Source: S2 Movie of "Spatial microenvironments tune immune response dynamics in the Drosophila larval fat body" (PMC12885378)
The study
The authors inject bacteria into fruit fly larvae and use light sheet microscopy of whole, live animals to follow antimicrobial peptide expression in the fat body, an organ with functions like those of mammalian liver and adipose tissue.

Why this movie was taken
It is one of two time-lapses used to measure reporter dynamics in single fat body cells. One live early third-instar larva, injected with E. coli-tdTomato, was briefly anaesthetised with ether, glued ventral side down and imaged in halocarbon oil (5x objective). Green: DptA-GFP, a transcriptional reporter for the antimicrobial peptide Diptericin-A; GFP is very stable. Magenta: fat body nuclei (His-RFP; driver cg-Gal4 in the caption, r4-Gal4 in the Methods). Single panel, maximum intensity projections, anterior to the left. The movie starts 5 h after injection; the printed clock runs from 0 to 178 min, about 2 min per frame. Scale bar 500 µm. Larval twitching and internal fluid flow can move the tissue.

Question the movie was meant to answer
How does the DptA-GFP signal behave over time in individual cells and across the fat body after infection?

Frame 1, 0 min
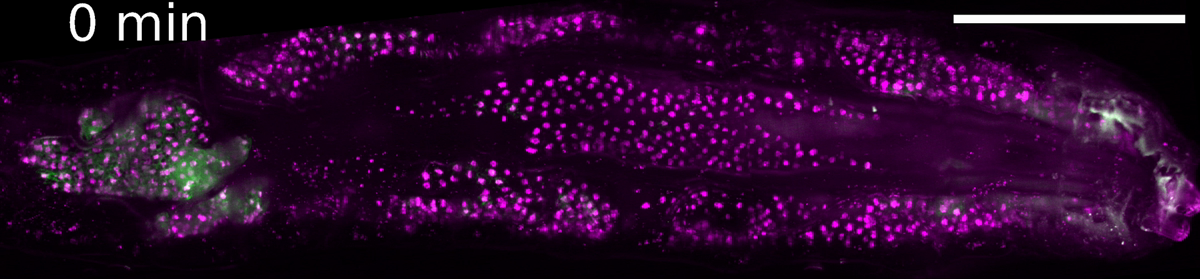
The fat body is a set of thin sheets and lobes, one cell thick in places, bathed in hemolymph; here His-RFP marks the large nuclei of its cells in an anterior mass, long bands along both flanks and a dorsal midbody sheet that is probably two strips side by side. Besides storing nutrients, it is the larva's main source of systemic antimicrobial peptides. From other work, DAP-type peptidoglycan, the kind E. coli carries, triggers the Imd pathway through PGRP-LC and PGRP-LE (PMC2483946); the NF-κB factor Relish then switches on Diptericin-A. Because GFP must mature and then persists, DptA-GFP reports accumulated past transcription: a rise means recent promoter activity, but a plateau need not mean the promoter is active. The experiment asks whether cells respond together or region by region.

Five hours after injection, the response is already under way but uneven. Anterior fat body cells hold the clearest DptA-GFP, strongest in a cluster at the rear of the main lobe, with reporter filling the cytoplasm around the nuclei, while neighbours in the same lobe are much dimmer. The tailward parts of both flanks are next, with a fainter signal; the front flank lobes and midbody show little, though they are equally marked as fat body. Both ends may sense bacteria sooner or respond more strongly. Sharing one hemolymph need not mean equal exposure, because in this study's other larvae bacteria are pumped toward the head by the heart and gather unevenly. The intense glare at the tail tip may be cuticle autofluorescence rather than expression.

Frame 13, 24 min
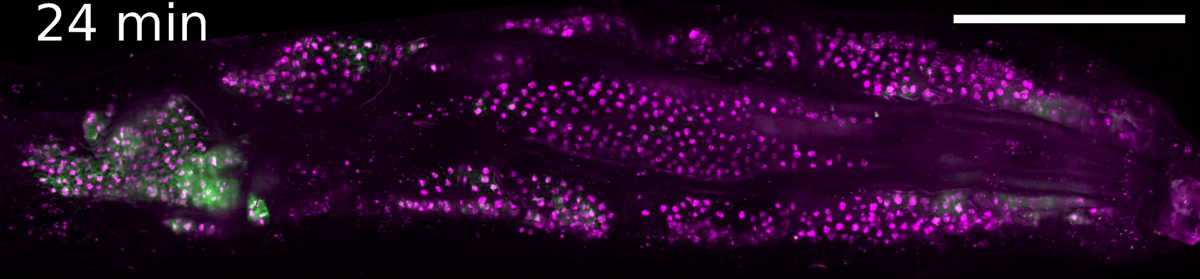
Anterior fat body cells are still building up DptA-GFP, and the early responders are pulling further ahead. The rear cluster of the main lobe dims slightly at first as the tissue shifts, then brightens from about 12 min, with reporter filling the cytoplasm of several neighbouring cells. Because GFP takes time to be made and mature, this rise probably reflects Diptericin-A transcription from tens of minutes earlier. Just behind the lobe, a small group of cells also becomes bright, but the lobe it belonged to moved and changed shape, so some of its gain may come from a better view or stacked cells.

The tailward flanks are gaining too: their reporter rises by about half, and on the clearer side roughly a quarter of the cells are now plainly positive. The front flank lobes show only scattered, faint responders beside dim neighbours, and the midbody sheet stays almost dark apart from a few cells at its front tip. So far cells seem to cross a threshold at different times or strengths, with both ends of the fat body ahead of the middle, rather than in a smooth wave from the head. The tail-tip glare nearly vanishes as the tail shifts while reporter in the flank cells beside it grows, so the glare fits cuticle and the flank signal fits expression.

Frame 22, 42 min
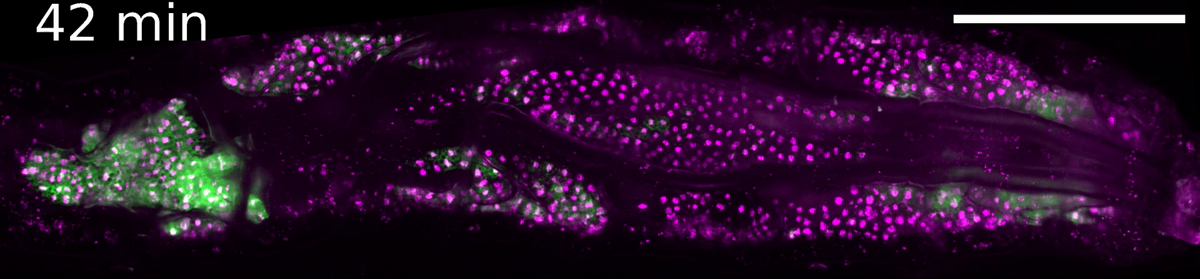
Anterior fat body cells are now accumulating DptA-GFP across the whole main lobe, on top of the lead held by the rear cluster. That cluster brightens steadily and its bright zone reaches forward into neighbouring cells. The lobe keeps roughly the same shape, so this gain is hard to blame on movement alone. The dimmer cells ahead of it also gain reporter, seen as a cytoplasmic mesh around dark gaps that are probably lipid droplets. Early differences therefore look more like differences in timing or rate than a fixed split into responders and non-responders. Many nuclei in the cluster now look pale, probably because GFP diffuses into them or lies above them in the projection.

One cell in the small lobe alongside outshines its neighbours from about 30 min. The tailward flanks keep rising, by well over half in this interval, and stay ahead of the front flank lobes, where more cells now carry reporter. In the midbody sheet, a group near the middle and cells along one edge of its forward half become faintly positive, away from both ends, which argues against a simple wave; that edge is also narrowing as the tissue curls, so stacked cells may add to its signal. The group behind the main lobe fluctuates as it moves but trends upward.

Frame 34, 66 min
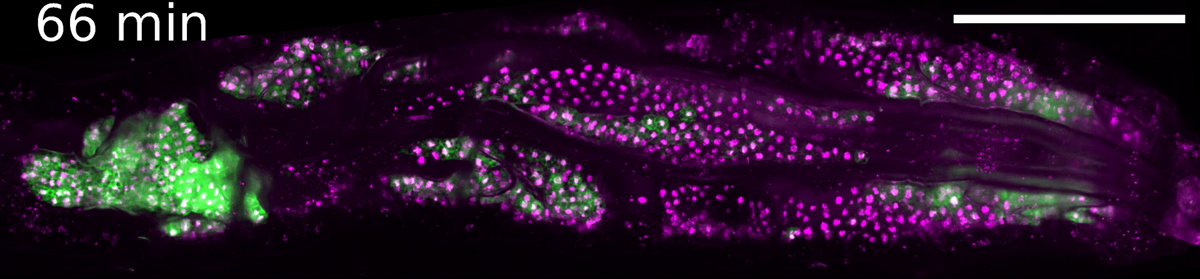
Anterior fat body cells keep accumulating DptA-GFP, and the rear cluster has merged into an almost even bright sheet in which cell borders are hard to see. Its cells still gain, which implies that Diptericin-A was transcribed strongly in the recent past, but the display is now near its ceiling there, so further rises may be hidden. The tissue ahead of it and the adjoining flap, which keeps its cytoplasmic mesh, gain at least as much on the display, so they have begun to catch up. The boundary between flap and cluster stays fairly sharp, which suggests cells fill with their own reporter rather than sharing GFP.

In the small lobe alongside, one cell remains well ahead of its neighbours, so differences between cells probably add to any difference in exposure. The tailward flanks gain about as much reporter as the anterior cluster and more than the front flank lobes, where many cells on both sides are now positive; the forward part of each rear flank lags. The midbody sheet now takes part in earnest: a mid-sheet group brightens strongly and one edge of the forward half becomes a continuous reporter-positive band, partly thickened by curling, while most interior cells lag. The organ is therefore filling from its two ends, with patches starting between them.

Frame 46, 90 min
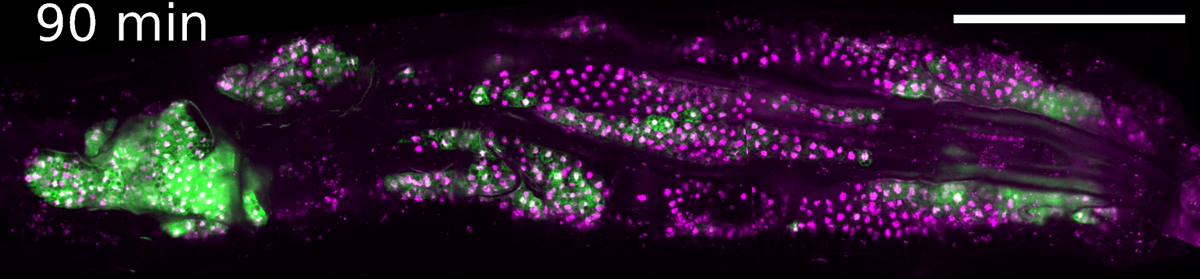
Fat body cells outside the anterior mass are now adding DptA-GFP more clearly, but still cell by cell. At the front tip of the midbody sheet, one or two cells that were faintly positive become much brighter, most clearly from about 86 min, with reporter ringing the nuclei and outlining dark, probably lipid-filled gaps. Cells a few diameters away in the same sheet stay almost dark. Neighbours this close probably meet similar dissolved peptidoglycan, so they may differ in Imd sensitivity, transcription or translation; uneven contact with bacteria is also possible and is not reported here. A small tilt could exaggerate the final jump.

The mid-sheet group keeps brightening and cells at the sheet's rear tips turn positive, as do more cells in the front flank lobes, with bright and dim cells intermixed, so activation is broad but uneven. The tailward flanks go on gaining, on one side faster than the front flank lobes, while the forward part of the same flank remains almost dark.

In the main lobe, the forward part is catching up with the near-saturated rear cluster and the boundary between them is softening. This fits differences in timing or rate over a fixed split, although the display ceiling on the cluster would also narrow the gap.

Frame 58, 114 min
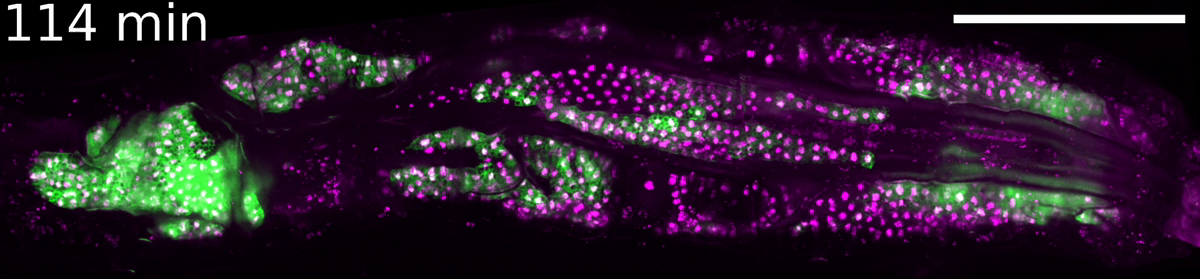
Fat body cells mostly build on the pattern they already had, and nearly seven hours after injection their response is still a mosaic. The front flank lobes gain DptA-GFP modestly, and their cytoplasm looks more filled. Yet at the edge of one lobe a cell with a large nucleus carries almost no reporter throughout, beside clearly positive neighbours. Such close neighbours probably meet similar hemolymph, so its threshold or expression capacity may differ. The opposite front lobe seems to gain positive cells at its rear, but they slide into view already bright, so this is movement, not new activation.

At the midbody sheet's front tip, the outermost bright cell levels off after its rise, while those just behind it continue to gain. Stable GFP could hide whether Diptericin-A is still transcribed in the cell that has levelled. The mid-sheet group gains by about a quarter and the tailward flanks by somewhat more than a tenth, while many interior cells of the sheet's forward half remain dark.

In the main lobe, the forward cells keep closing on the rear cluster, although the cluster is too near the display ceiling for its own gain to be read. Total reporter in the fat body is still rising, but more slowly than in the previous interval.

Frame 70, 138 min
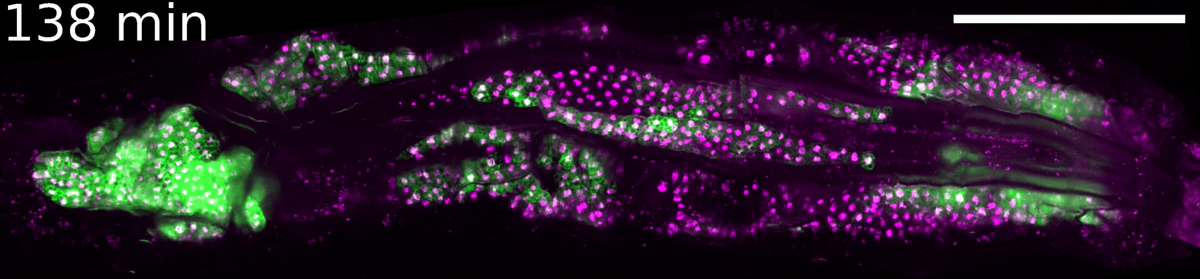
The fat body has entered a slow phase: total DptA-GFP is almost flat, and the mosaic set earlier persists. At the midbody sheet's front tip, the outermost bright cell slips slightly while those just behind it still gain, beside dim neighbours. The mid-sheet group and the tailward flanks gain at most slightly, and the main lobe's rear cluster stays too near the display ceiling to judge. With stable GFP, a flat signal fits either low continuing synthesis or a promoter that has already quietened. The clearest gain is in a blurred patch between the tailward flanks, near the midline, which rises by more than half. It shows no sharp nuclei, so it may be deeper fat body or another organ; Malpighian tubules also make diptericin after immune challenge (PMC3395640).

The largest change is mechanical. One front flank lobe flexes between about 122 and 130 min, probably from twitching or hemolymph flow. A cell there sharpens from a diffuse glow into a bright cell with a GFP-filled nucleus, more likely refocused than newly activated. The nearly reporter-free cells at this lobe's inner edge stay negative through the flexing, so the view alone does not explain their silence.

Ahead of the midbody sheet, small clumped spots carry no visible reporter and stay in place. If cg-Gal4, which is also active in blood cells (PMC7815749), is the driver, they may be attached hemocytes; clumps of E. coli-tdTomato are another possibility.

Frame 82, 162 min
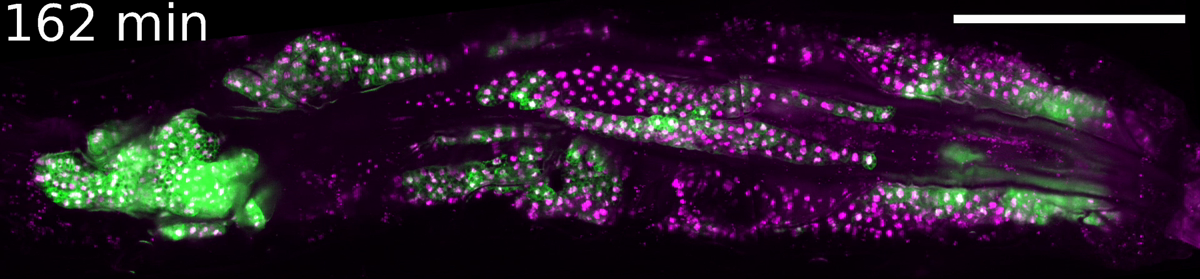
The fat body stays on its DptA-GFP plateau about 7.7 hours after injection: I see no convincing new responders, and most bright and dark cells keep their ranks. The blurred midline patch near the tail is still rising, but more slowly. At the midbody sheet's front tip, the outermost bright cell loses about a fifth of its signal, while the bright cells just behind it hold their level. Its nuclei stay sharp in the His-RFP channel, so it has not simply left the view; thinning, turning or leakage of GFP could each lower the signal. Elsewhere reporter made earlier would persist anyway, so the plateau shows that net accumulation is slow, not that Diptericin-A transcription has stopped.

What changes most is tissue shape. One front flank lobe flattens progressively: its inner strand narrows, its nuclei look squeezed or edge-on, and its reporter fades at the front end. The ring of fat body behind it also closes up by 162 min, so this flank is probably being compressed or rolled by body-wall movement or hemolymph flow. In the same lobe, a cell with a bright, GFP-filled nucleus turns into a patchier patch of cytoplasmic reporter. With stable GFP, a new viewing angle or focus explains this better than protein loss or nuclear export. Single-cell traces from this lobe therefore need cautious reading.

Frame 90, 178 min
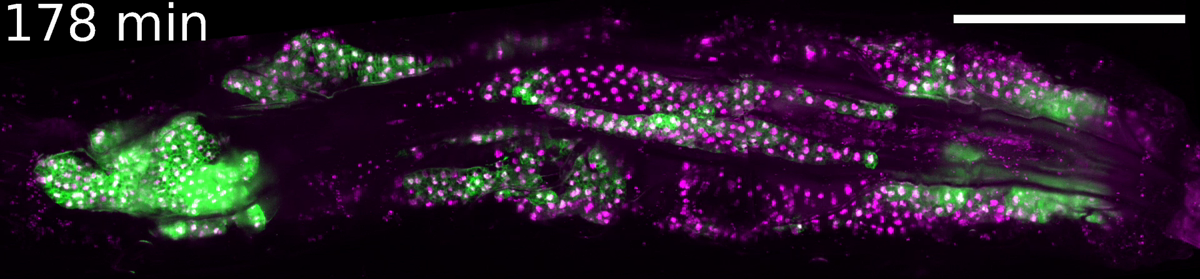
The fat body ends the movie, about 8 hours after injection, still on its DptA-GFP plateau overall, with anterior cells far ahead, the tailward flanks clearly positive and a mosaic between them. One cell breaks the pattern: the outermost bright cell at the midbody sheet's front tip loses about half its remaining signal in some 18 min and ends little brighter than its weak neighbours, while the bright cells just behind it hold their level. Its nuclei remain visible and hardly dim, so defocus alone explains this poorly. GFP is too stable to vanish because transcription stopped; a turned or thinned cell, or one leaking its contents, is likelier, and the movie cannot say which.

The other clear change is mechanical. In the distorted flank lobe, the tissue bridging its front and rear parts shifts: the old gap narrows while a new space opens ahead of it, crossed by thin branching strands that are probably tracheae. From about 168 min a reporter-positive mesh comes into view along the inner side, already bright and with few sharp nuclei, so it was probably unfolded or refocused rather than newly activated. Meanwhile, a bright cell at the rear part's front edge becomes thin and dim, more likely turned or stretched than emptied of stable GFP.

Over three hours, cells differed in timing and amount, with both ends of the organ ahead of the middle and no smooth wave from the head. Whether Diptericin-A transcription has stopped remains unknown.

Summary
The larval fat body is a blood-bathed organ that secretes antimicrobial peptides. From other work, bacterial peptidoglycan activates the Imd pathway and Relish, which switches on Diptericin-A; stable DptA-GFP records the accumulated output. At 0 min (5 h after injection), anterior cells already hold reporter, the tailward flanks hold a little, and the front flanks and midbody are nearly dark. The anterior rear cluster rises first, reaching half its final signal by about 34 min, and nears the display ceiling; the forward part partly catches up. The tailward and front flanks reach half near 55 to 60 min, and the midbody sheet near 75 min, cell by cell, strongly at its front tip and middle. Total reporter is then almost flat from about 114 min, apart from slow gains in some midbody cells and in a blurred midline patch near the tail. From about 138 min one bright cell at the sheet's front tip fades to less than half its level. Much late change in the front flank lobes is tissue folding.

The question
The movie answers this partly. DptA-GFP rises in individual cells at different times and to different levels, then mostly persists. Across the organ the two ends lead (0 and 24 min), followed by the front flanks (42 and 66 min) and a patchy midbody (66 and 90 min), with weak cells remaining beside bright ones at 138 and 178 min. This argues against a simple head-to-tail wave. The study's companion time-lapse of another larva shows the same order, with the anterior mass and tailward flanks before the midbody. Onset in the earliest cells precedes the movie, saturation hides late anterior kinetics, and stable GFP cannot show whether transcription stops. There is no uninfected control here.

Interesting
1. Both ends of the fat body respond before the middle, and one rear flank divides into a nearly dark forward part and a positive tailward part (visible from 24 min, clear at 178 min). The heart might set this by pumping bacteria toward the head and drawing them in near the tail; regional cell identity is the alternative. I am confident of the pattern, unsure of the cause. Test: image the reporter in larvae without a heartbeat, vary the injection site, and compare Imd components by region.

2. The outermost bright cell at the midbody sheet's front tip loses more than half its reporter between 138 and 178 min while its nuclei stay visible and the bright cells behind it hold their level. It may be turning, thinning or leaking. I am sure of the fall, not of the cause. Test: add a second stable cytoplasmic marker and a membrane-integrity dye, and image in 3D.

3. Nearly silent cells sit beside strong responders in the front flank lobes, even through flexing. They may have high thresholds or low expression capacity. I am moderately sure. Test: combine a destabilised or MS2 transcription reporter with Relish imaging and a constitutive fluorescent control.

